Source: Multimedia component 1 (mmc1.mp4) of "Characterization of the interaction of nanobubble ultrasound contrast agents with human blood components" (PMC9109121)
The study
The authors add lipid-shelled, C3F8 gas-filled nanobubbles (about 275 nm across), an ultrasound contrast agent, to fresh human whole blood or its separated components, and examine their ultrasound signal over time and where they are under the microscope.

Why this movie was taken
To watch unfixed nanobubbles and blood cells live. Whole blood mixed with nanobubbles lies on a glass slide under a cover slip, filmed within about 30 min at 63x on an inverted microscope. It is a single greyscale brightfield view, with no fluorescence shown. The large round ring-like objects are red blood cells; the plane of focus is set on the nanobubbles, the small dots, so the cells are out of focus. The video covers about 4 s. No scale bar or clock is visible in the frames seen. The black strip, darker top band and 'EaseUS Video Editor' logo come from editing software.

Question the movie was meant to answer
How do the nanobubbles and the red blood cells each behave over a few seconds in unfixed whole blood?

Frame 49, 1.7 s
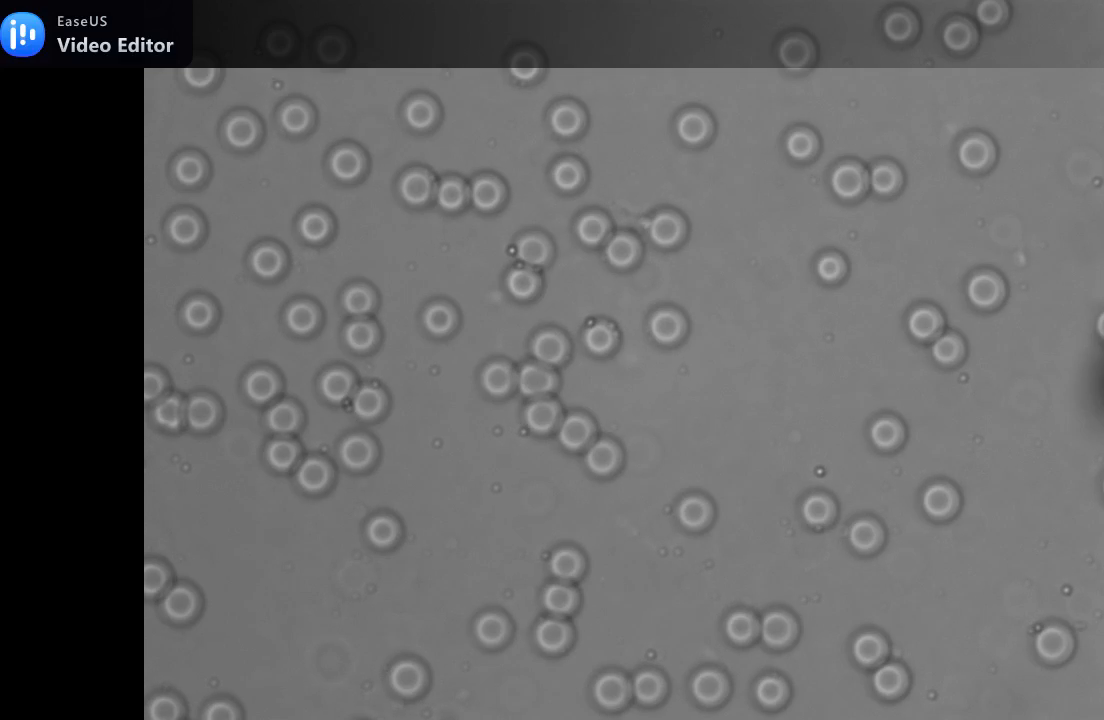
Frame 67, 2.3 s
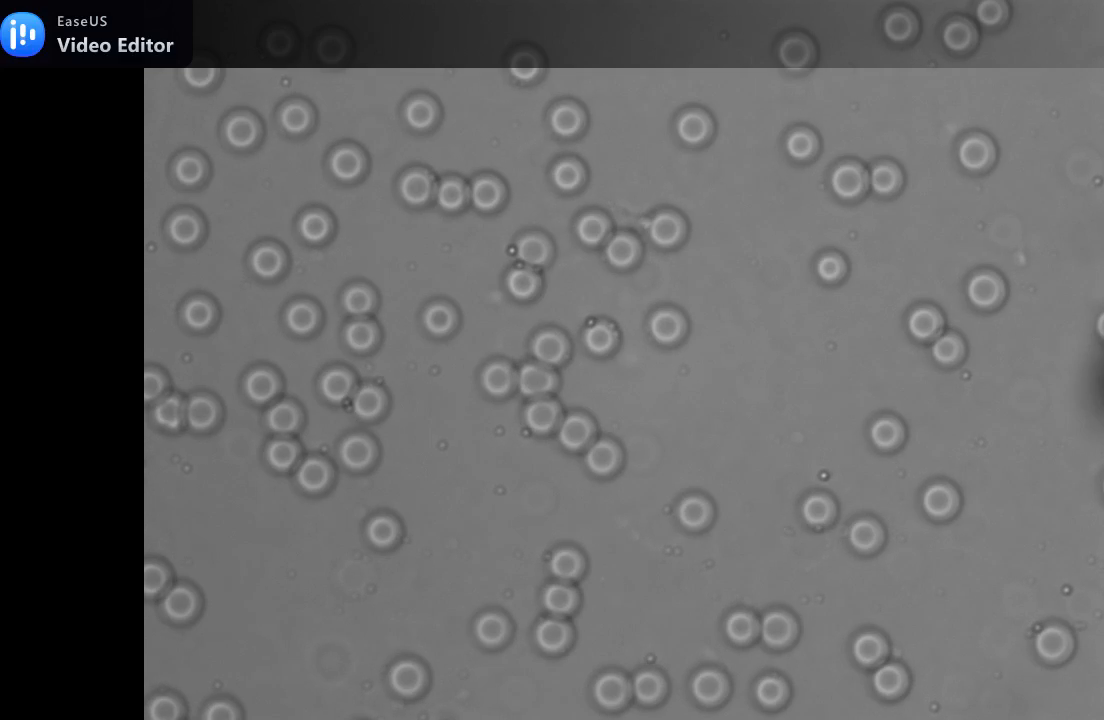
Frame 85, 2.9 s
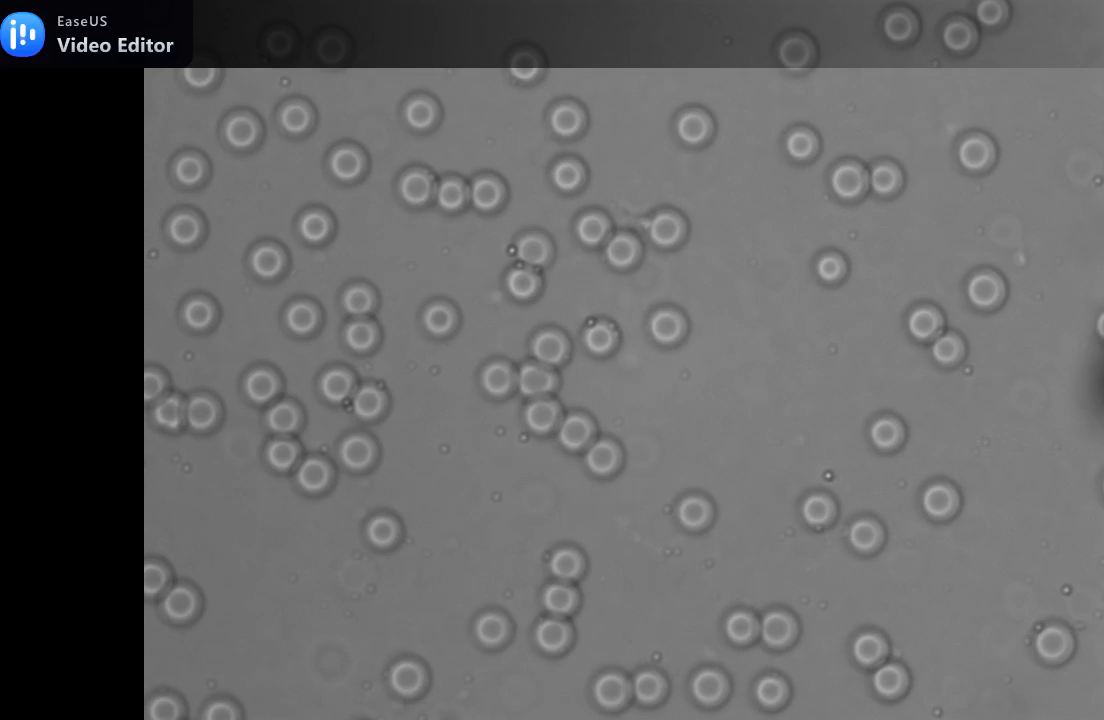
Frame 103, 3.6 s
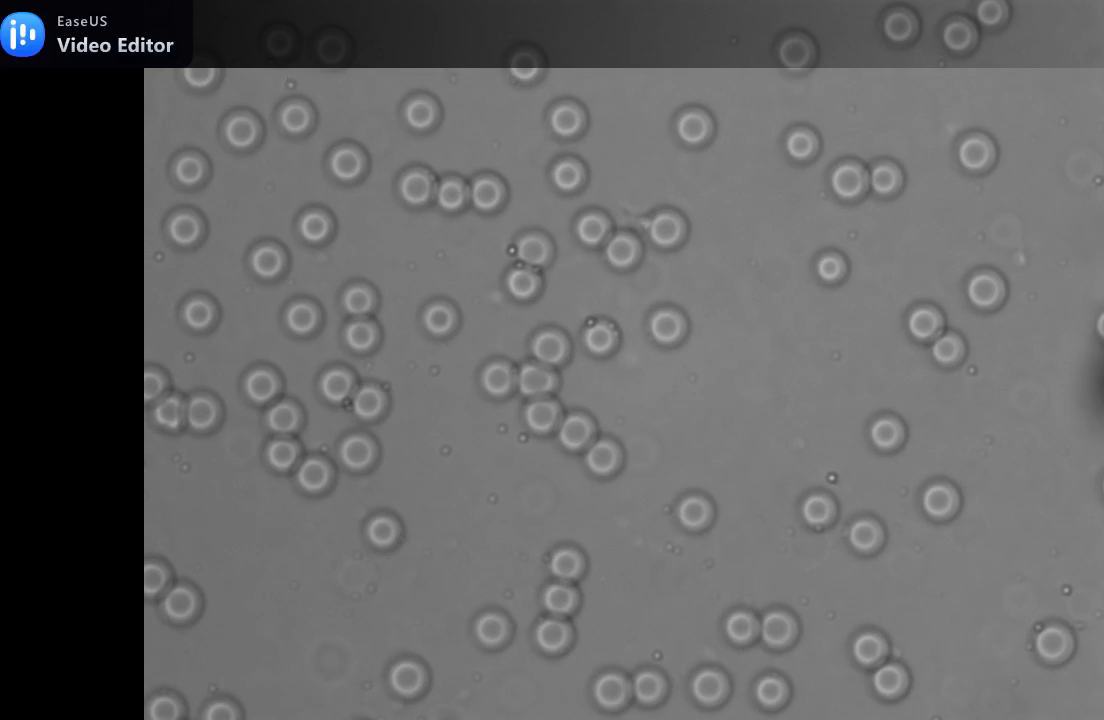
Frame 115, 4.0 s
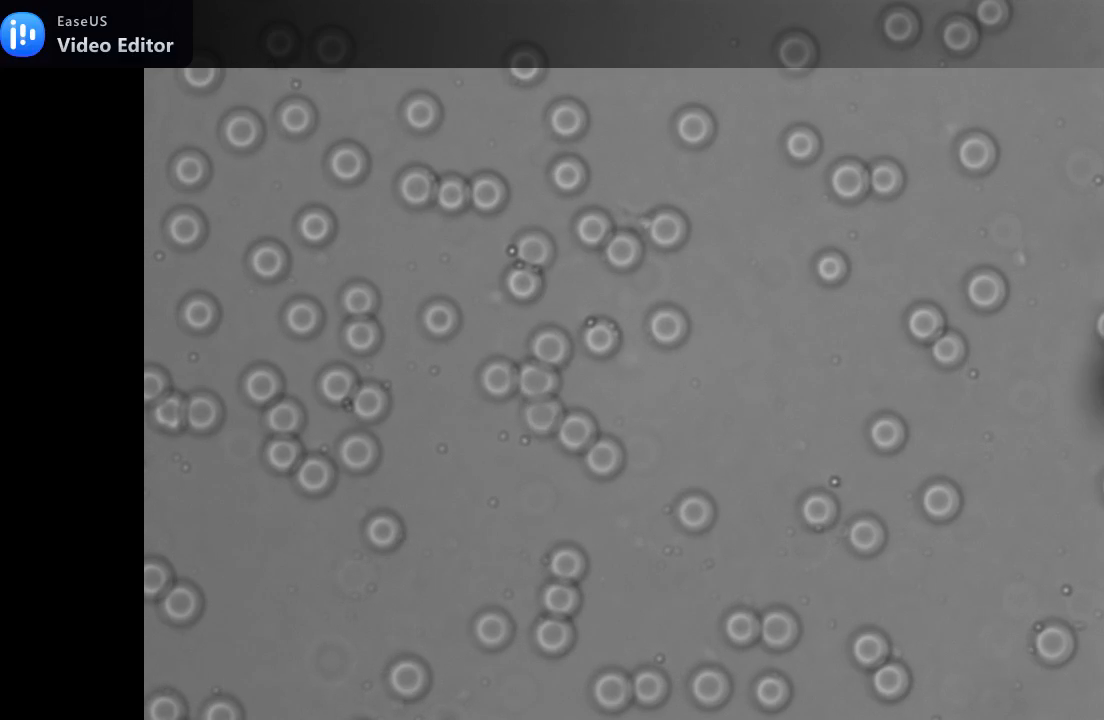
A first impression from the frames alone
One chain cell abruptly loses optical contrast without swelling or leaving its contacts. Seen: the bright ring and dark halo are steady until about 3.6 s, then weaken together by 3.9 and 4.0 s. The outline turns more polygonal, while position and neighbour contacts persist and other cells look unchanged. Known: refractive contrast of a red cell comes mainly from haemoglobin, and osmotic lysis normally goes through a swollen, spherical stage. Inference: a fade within tenths of a second without visible swelling suggests sudden haemoglobin loss through a membrane opening, perhaps in a cell strained by its contacts, rather than ordinary osmotic sphering. Tilting, flattening or a height change remains possible, and the clip ends before an end state is reached.

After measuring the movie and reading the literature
A red blood cell caught fading, probably lysing
In the last half second of a 4 s clip of blood mixed with nanobubbles, one of 67 red cells loses about 30% of its optical contrast without moving or growing, most likely because it burst and began to leak haemoglobin, though the clip ends too soon to prove it.

First, what could not be tested: there is no absorption or phase image, no focus series, no longer film and no blood without nanobubbles. Fig. S5, the figure for this film, could not be displayed. The event is one cell of 67 in one movie.

Seen: in a chain of touching red cells, the cell at the bend is steady until about 3.6 s and then dims. The 119 frames contain 19 source images, so the fade rests on three: contrast 0.98, 0.80, 0.70. Of 67 cells, 65 end between 0.989 and 1.012; the target ends at 0.685, and its angular neighbour at 0.905. A synthetic 30% fade is recovered correctly. Bright ring and dark halo weaken together; averaged ring radius stays 12 px and the cell does not move. The dimming is strongest toward the angular neighbour, whose far half also drops about 4%. The polygonal look is at least partly uneven dimming.

Inferred: red-cell contrast comes mostly from haemoglobin (established knowledge), so lysis with haemoglobin escape is the likeliest explanation (about 70%). Light summed over the cell and halo rises above all control cells at 26-50 px, but falls inside 20 px and is not significant at 60 px. This is weak support, because light may only have been redistributed. Tilt, flattening or lift, perhaps shared with the neighbour, stays at about 25%.

Faint rings are also present. Seven of eight measured have radii of 12-14 px, against 11.2 +/- 1.1 px in 22 isolated intact cells. They could be ghosts, but being slightly larger they fit the paper's label 'RBCs that are out of plane' just as well. I do not claim that the paper is wrong.

The first reader's argument that no swelling means no osmotic lysis fails: swelling may precede the clip, and a defocused ring is no volume measure. In electroporated cells, swelling comes first, lysis starts abruptly, and refractility falls over about 1.5 s (PMC10097772). The speed here is therefore ordinary for lysis. Recoil and contraction reported there were not seen here.

Cause is untested: nanobubbles, contact strain, glass and dilution cannot be separated. The passages of the source paper found by keyword and its supplement text do not mention lysis. What remains is a probable single example of a known process, useful mainly as a caution about cell health in such preparations. A longer film at a haemoglobin band, with a focus series and a no-bubble control, would decide it.

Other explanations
1. Tilt, flattening or partial lift/settling, without lysis, perhaps of two linked cells (about 25%). For: uneven loss strongest at one contact; the angular neighbour drops 4-10% in the same images. Against: averaged ring radius stays 12 px, no shift. I have no calibration of how ring radius changes with height here, so this is not excluded. 
2. Field focus drift or lamp change: under 1%; 65 of 67 cells stay within 0.989-1.012 and mean brightness is constant. 
3. Codec or editing artefact (about 4%): re-edited, compressed video. Against: two successive source updates change the same cell in the same direction, with a ring-shaped difference; elsewhere mainly small moving dots change. 
4. A dot covering the cell: about 1%; dots are much smaller than the ring and halo that change. 
If it is lysis, osmotic or glass stress, the cover slip, dilution, contact strain and nanobubbles cannot be told apart.

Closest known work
PMC10097772 (opened, passages): electroporated human red cells swell to a critical volume, lyse abruptly, eject a haemoglobin jet, grow less refractile over about 1.5 s, contract and end as ghosts. Same: abrupt start and fading within about a second. Different: isolated, electropulsed, self-propelled cells; here an unpulsed cell held in a chain, with no recoil, contraction, swelling or end state seen. It also cites older reports of abrupt lysis under light and hypotonic stress, not opened. What is left as new is only one probable instance in a nanobubble-blood preparation. PMC9109121 (source, opened): same film, event not mentioned in the passages read. PMC11854928 (not opened, abstract only): saponin-driven shape change and haemolysis. PMC12266114 (not opened, abstract only): micro- versus nanobubbles, no bearing on lysis.

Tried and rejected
Field-wide focus, drift and lamp change: rejected. Swelling or translation of the target: none detected. Window overlap as the full cause of the neighbours' drop: holds for the lower neighbour, not wholly for the angular one. Summed light: positive at 26-50 px, negative at 20 px, not significant at 60 px. Ghost ring size: 7 of 8 faint rings measured have radius 12-14 px, 1 of 8 has 17.5 px (the one at about (271, 641), beside a cell, so it may be halo); 22 isolated intact cells have 11.2 +/- 1.1 px, range 8-13. The faint rings are thus slightly larger on average, which fits out-of-plane cells as well as ghosts. The automatic faint-ring filter gave 18 candidates, some at cell edges, and is not used as a count. Dot tracker (836 mostly static noise tracks, output cut off): no claim about a jet moving dots. First profile attempt used a wrong y coordinate; corrected to (416, 541). Onset at the contact in frames 103-108: the halo rise there (+2.2) is no larger than one at another side where a dot passes (+3.4), so not claimed.

